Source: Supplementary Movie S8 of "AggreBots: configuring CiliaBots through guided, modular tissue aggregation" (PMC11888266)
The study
The authors grow spheroids from human airway basal stem cells, place them together while immature so that they aggregate, and let them mature into ciliated tissues (AggreBots) with cilia on the outer surface. They study how shape and cell source relate to cilia activity and movement.

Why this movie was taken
It is one of three films of cilia on hybrid AggreBots. This one was built from two spheroids of non-diseased cells (ND; called H in the supplement) and one of cells with CCDC39 mutations that cause primary ciliary dyskinesia (PCD), a mutation associated with immotile cilia. The AggreBot is embedded in collagen gel to limit whole-tissue movement. Single transmitted-light view, no fluorescent marker, 40X objective, recorded at 30 frames per second; no clock is printed. The paper's scale bar for these views is 75 µm. Nothing in the frames marks which part came from which spheroid. The analysed videos were digitally stabilised; whether this file was is not stated.

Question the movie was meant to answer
Is there cilia motion along the surface of this hybrid AggreBot, and how is it distributed?

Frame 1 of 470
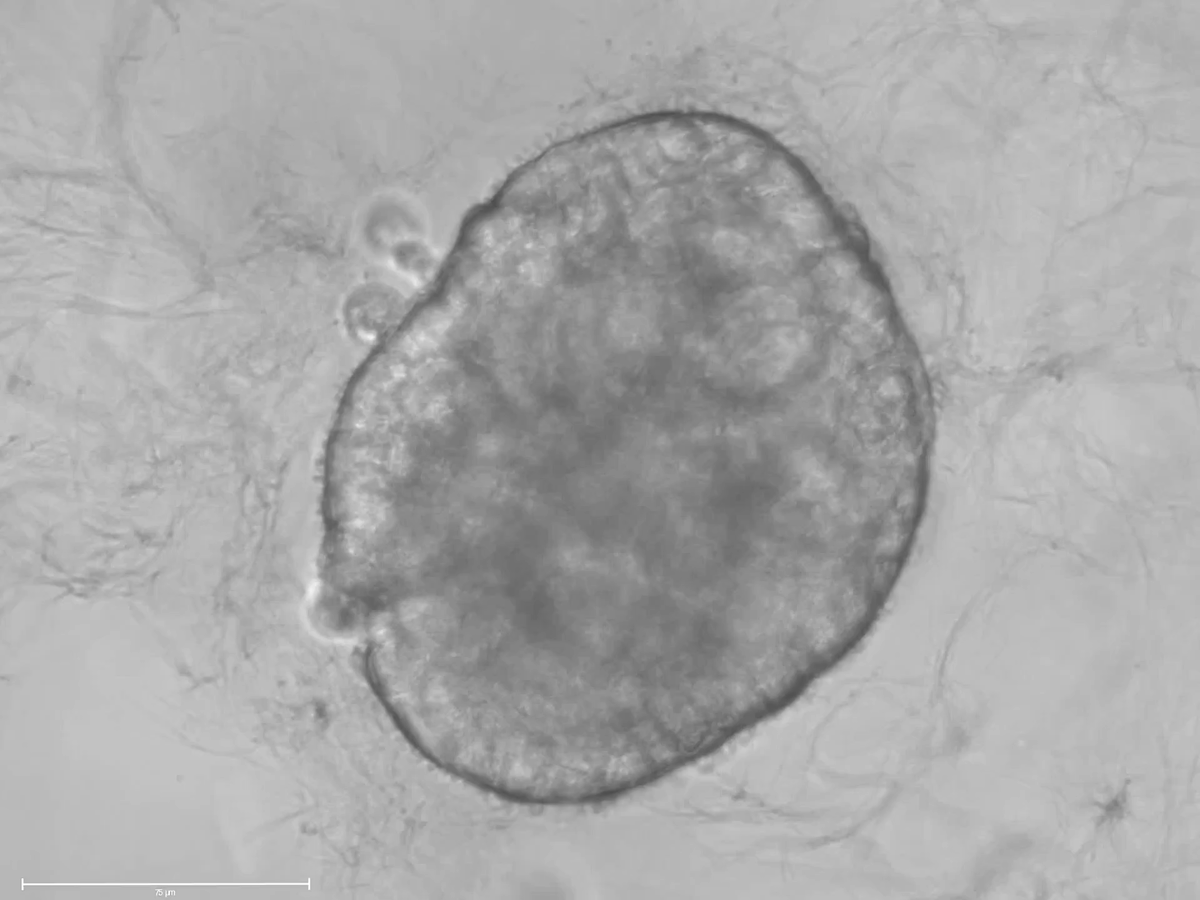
This AggreBot is a fused airway epithelium turned inside out, so its multiciliated cells face the surrounding collagen rather than an enclosed lumen. In airway cells generally, dynein arms slide the doublet microtubules of each axoneme against one another, and links between doublets turn that sliding into bending, typically several to more than ten beats per second. CCDC39, with CCDC40, forms the ruler that sets the 96-nm repeat where inner dynein arms and nexin links dock. Without it, axonemes are disorganised; cilia are still built and keep their outer arms, but other patients' cilia are reported as stiff, with small, rapid, ineffective strokes (PMC11274998), and the authors' cells as largely immotile. The test is therefore whether beating appears along this surface, and whether it is patchy, as two ND spheroids joined to one PCD spheroid might produce.

The three spheroids have already merged into one compact body, roughly 160 by 180 µm, bounded by a nearly continuous epithelial edge. The notch on one flank, occupied by a rounded body, could be a remnant of a fusion seam or just a local fold. Rounded cells beside the upper part of that flank are probably shed or extruded. Collagen fibres surround and hold the tissue. A fine fringe on several stretches of the edge, including the notched flank, fits cilia, but one still frame cannot show which beat, and fringe alone cannot separate ND from PCD cells.

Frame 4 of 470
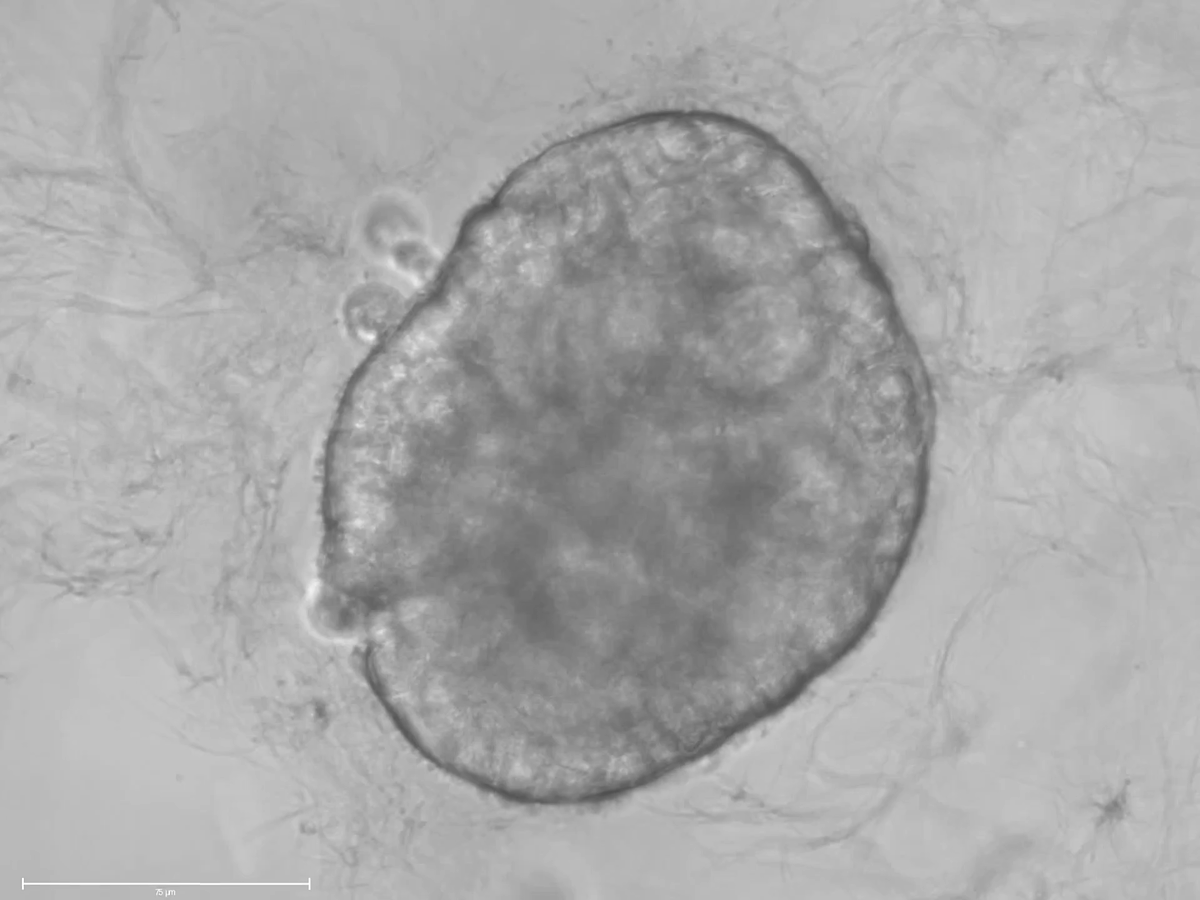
The AggreBot's outer cilia are already moving: within 0.1 s the short tufts along most of its edge change shape and lean from one image to the next while their bases stay rooted. The change is clear on the upper flank, over the top of the body, beside the ringed cluster of cells and along the lower flank. The tufts on the notched flank do not take part: once the slight shared motion of tissue and gel is removed, image-to-image change there is about a fifth of that along the active edge. This contrast along one continuous outline is hard to explain by jostling or registration, which would disturb every sharp edge alike. Cell migration or shape change would be far too slow.

Inside the outline, the texture of a pale rounded patch and of a dimmer area deeper in also changes, while the tissue between them and the notched flank stays nearly still. These could be cilia facing toward or away from the objective, or lining an internal cavity. Four images cannot give a frequency, but fast reshaping of rooted tufts makes dynein-driven bending much the likeliest cause. The still tufts cannot yet be assigned to CCDC39-mutant cells.

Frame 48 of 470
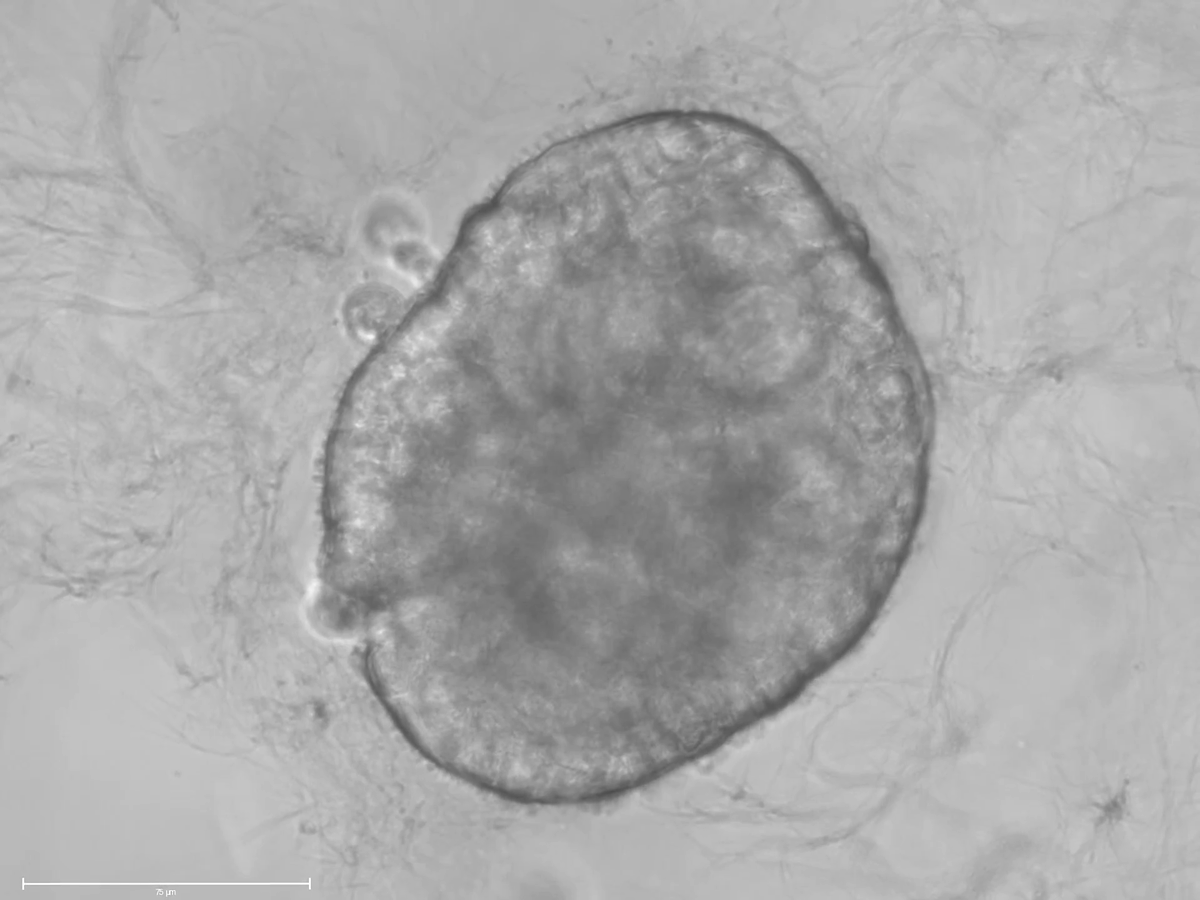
The AggreBot's outer cilia beat rhythmically, which settles that they are motile. Over about 1.5 s, tufts on the upper flank, the top of the body and the lower flank swing back and forth at fixed sites, most repeating three to six times per second. Repeated return to the starting position is what cyclic dynein-driven bending predicts, and tissue drift or a passing disturbance does not. The rate is slow for airway cilia, which averaged about 11 beats per second in another human bronchial culture (PMC8469815); temperature, immaturity or drag from the collagen are possible reasons. Thirty images per second follow such a rhythm, although other work warns that this rate can misjudge faster cilia (PMC9178357).

The pale rounded patch inside the outline shares the rhythm: its streaky texture becomes most unlike itself after about 0.13 s and partly returns by about 0.27 s, roughly four cycles per second. It is probably a ciliated surface seen face-on or a small ciliated cavity. The flank that carries the notch and the rounded cells remains quiet, although short projections stand on it too.

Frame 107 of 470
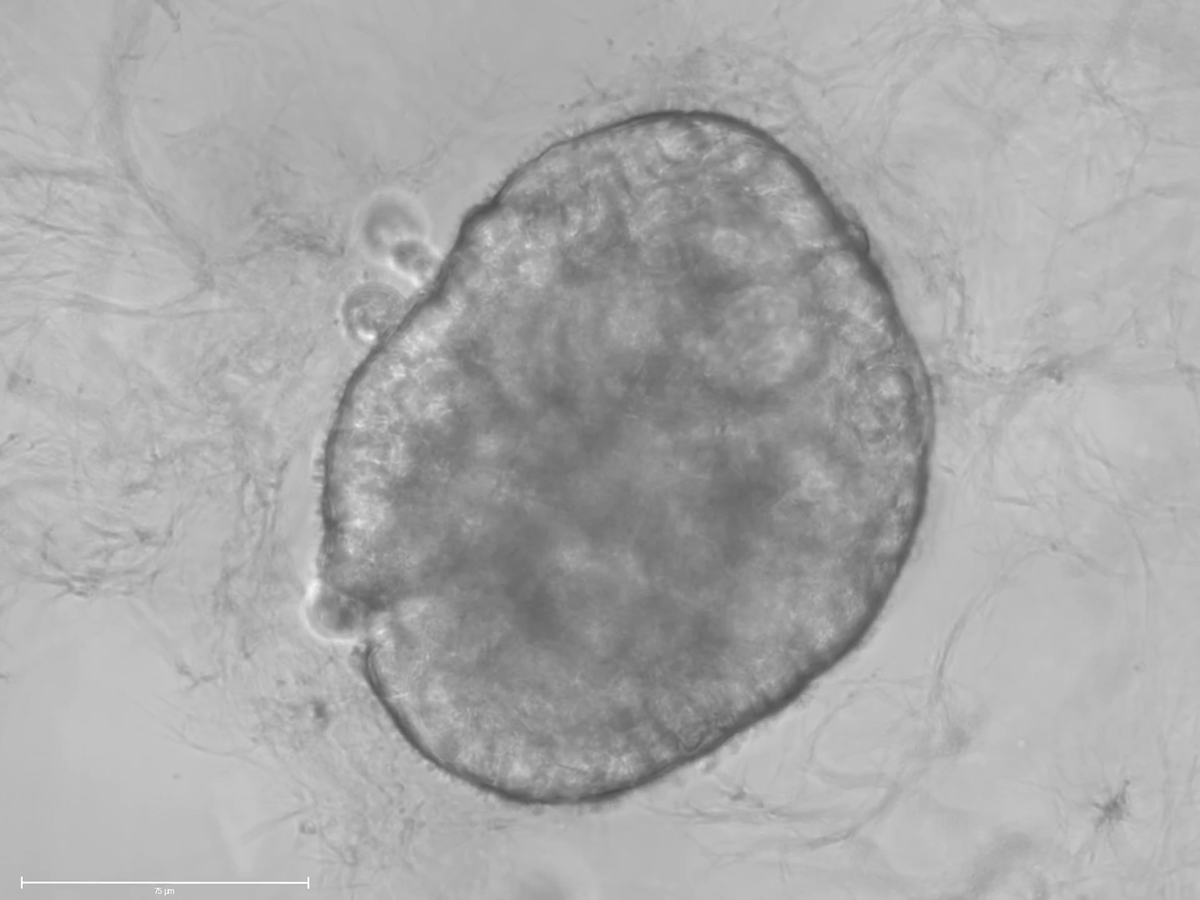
The AggreBot sustains its surface beating for another 2 s or so, and the boundary between beating and quiet edge does not move. From the upper flank, over the top, past the ringed cluster and along the lower flank, rooted tufts keep sweeping, interrupted by a few short gaps. The notched flank stays quiet through the same period, even though projections about 2 µm tall stand out sharply along part of it. Those projections look like cilia that are not beating, rather than bare cell surface. Stubby microvilli or attached matrix could look similar.

The pale rounded patch and the dimmer area deeper in also keep changing rhythmically, while the tissue between them is nearly still.

The body and collagen fibres keep their relative positions to within about 0.1 µm, so the beating does not make the tissue rotate or crawl through the gel. The scale bar shifts by about half a micrometre against them, suggesting that stabilisation removed a small shared motion. A fixed quiet stretch of about a third of the outline would fit one CCDC39-mutant spheroid among three, but nothing here marks genotype.

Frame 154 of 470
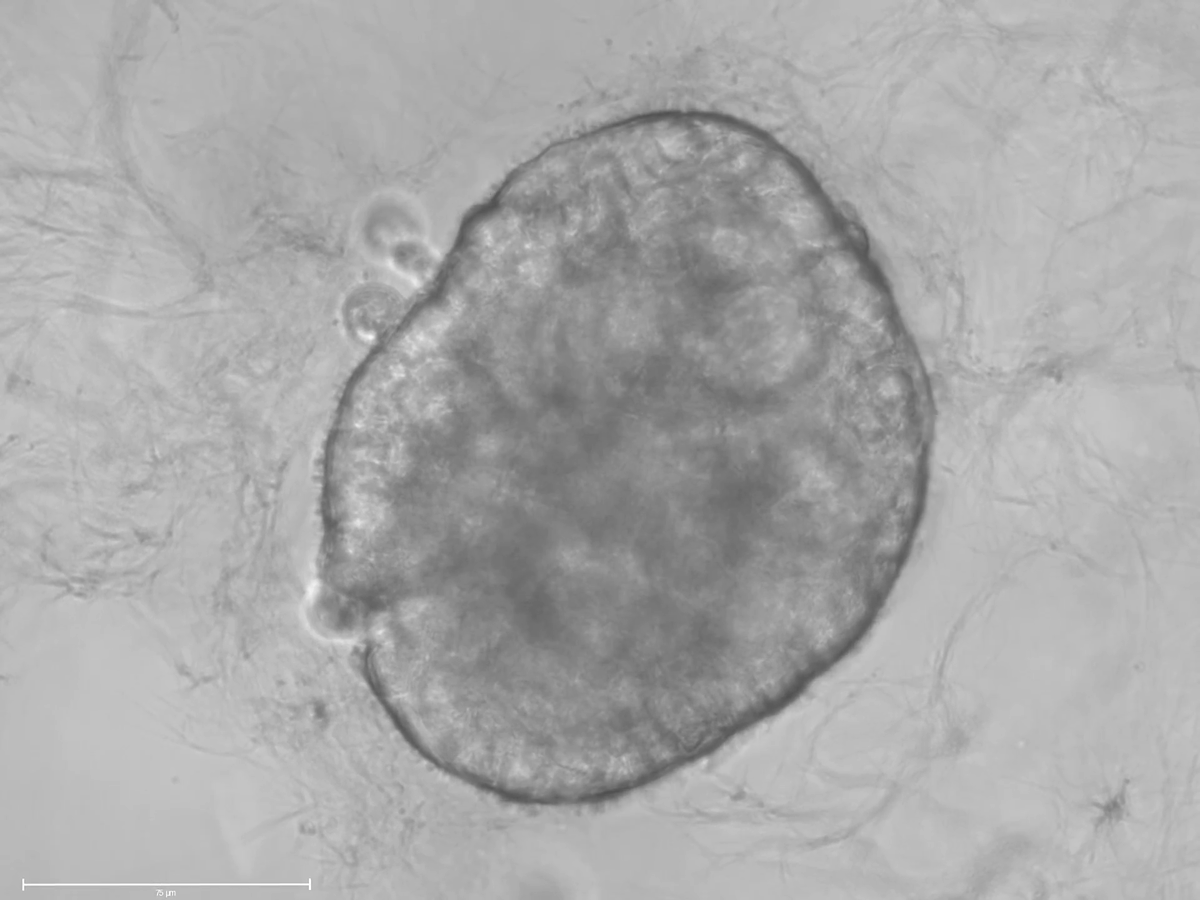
The AggreBot keeps beating at the same sites for another 1.6 s, bringing the total to about 5 s with no pause, spread or decline. That persistence fits ATP-powered dynein motion, and the outer edge carries the strongest of it. Just inside the upper flank, a broad band of surface texture also flickers. Its continuity with the beating edge suggests that the epithelium curves toward the viewer there, so the same outer cilia are partly seen face-on.

The pale rounded patch is about 25–30 µm across, wider than the apical face of a typical airway multiciliated cell, so it probably represents several cells. It lies apart from the edge, and may be a piece of outer surface above or below the focal plane or a small internal cavity. The distinction matters because enclosed cilia would stir their own fluid but add little to propulsion, so this patch should be counted separately from the outer-surface beating.

The notched flank remains still. Since its edge is about as sharp as the beating edge, poor focus alone is an unlikely explanation there.

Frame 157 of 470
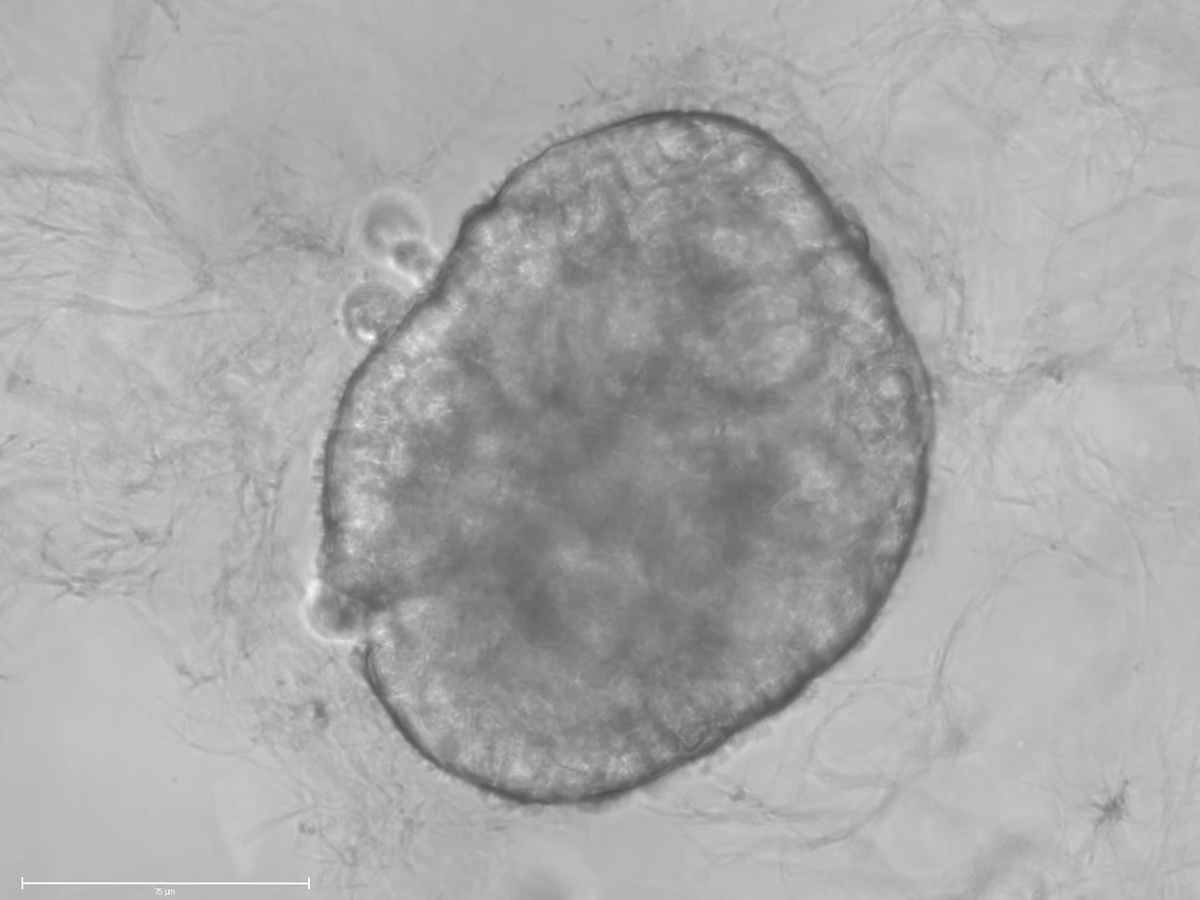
The AggreBot's cilia move visibly within single 33-ms steps. Over 0.1 s, tufts on the upper flank change lean and spacing from image to image, a tuft beside the ringed cluster changes outline, and the fuzzy fringe of the lower flank thickens and thins. At rhythms of about four to five beats per second, this interval spans a little under half a cycle, so each image catches part of one sweep rather than a whole beat. Cell crawling or contraction would be far too slow.

The flank with the notch makes the comparison: its short projections keep the same outline in all four images. Registration error would blur them as much as the beating tufts, so the difference lies in the cilia or their cells.

Inside the pale rounded patch, oblique streaks give way to a softer pattern and then to different curved bands, consistent with cilia passing through part of a stroke. The quiet projections may be immotile CCDC39-mutant cilia, but this interval cannot show which spheroid formed that flank.

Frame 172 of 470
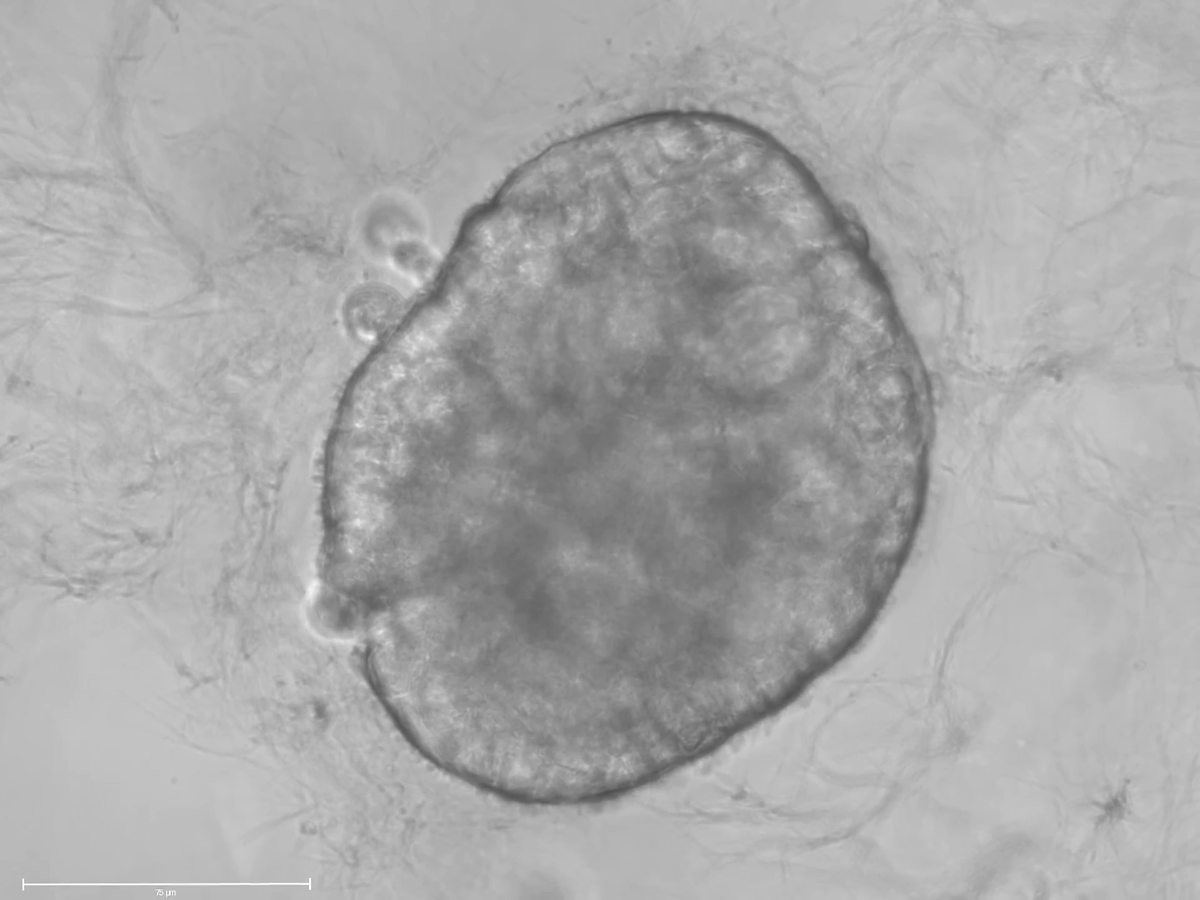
The AggreBot continues to beat for another 0.5 s, about two cycles at its prevailing rhythm, with no new site joining or stopping. The surface tufts remain the strongest source. The ringed cluster of cells or vesicles near the adjacent flank keeps its overall arrangement, but its fine texture also changes, so it is not a motionless neighbour. It sits against a beating stretch of edge; either cilia lie above or below it, or the beating nearby shakes it. The dense tissue in the middle of the body is the stiller reference, and against it both the ringed cluster and the pale patch are plainly active.

In other airway epithelia, neighbouring cilia can couple through the surrounding fluid into travelling metachronal waves. Here, tufts a few micrometres apart are often at different points of their stroke, and no single wave runs around the outline. Short local waves remain possible.

The projections on the notched flank stay still, so uneven beating along the outer surface continues to be the main pattern.

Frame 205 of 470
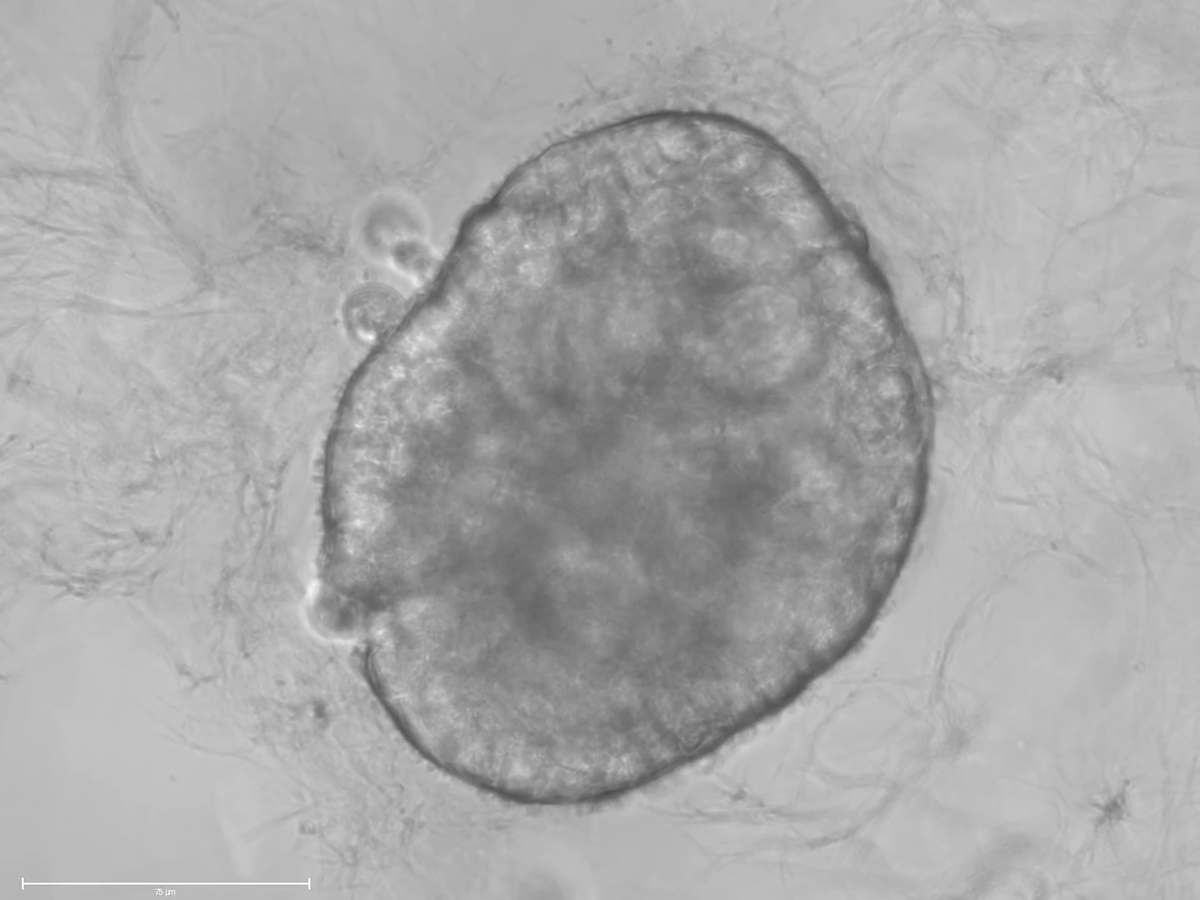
The AggreBot continues beating for another 1.1 s, about 7 s in all, and its tufts keep their own rates. One tuft at the top of the body repeats about 4.8 times per second, while another about 25 µm along the same edge runs nearer 4. Cilia that were strongly coupled would share a frequency, so these cells are beating largely independently, as might be expected in a young epithelium or under the uneven load of collagen.

The rounded cells beside the upper flank stay where they were, and no particle visibly streams along the outer edge. This does not argue against surface beating, which the tufts show directly: collagen probably holds the cells and limits flow, and cilia can beat without carrying anything visible.

Inside the pale rounded patch the streaks and bands also keep cycling, within a rim that holds its form. The notched flank remains quiet. Immotile CCDC39-mutant cilia would explain that simply, but immature or damaged ND cells could be equally still.

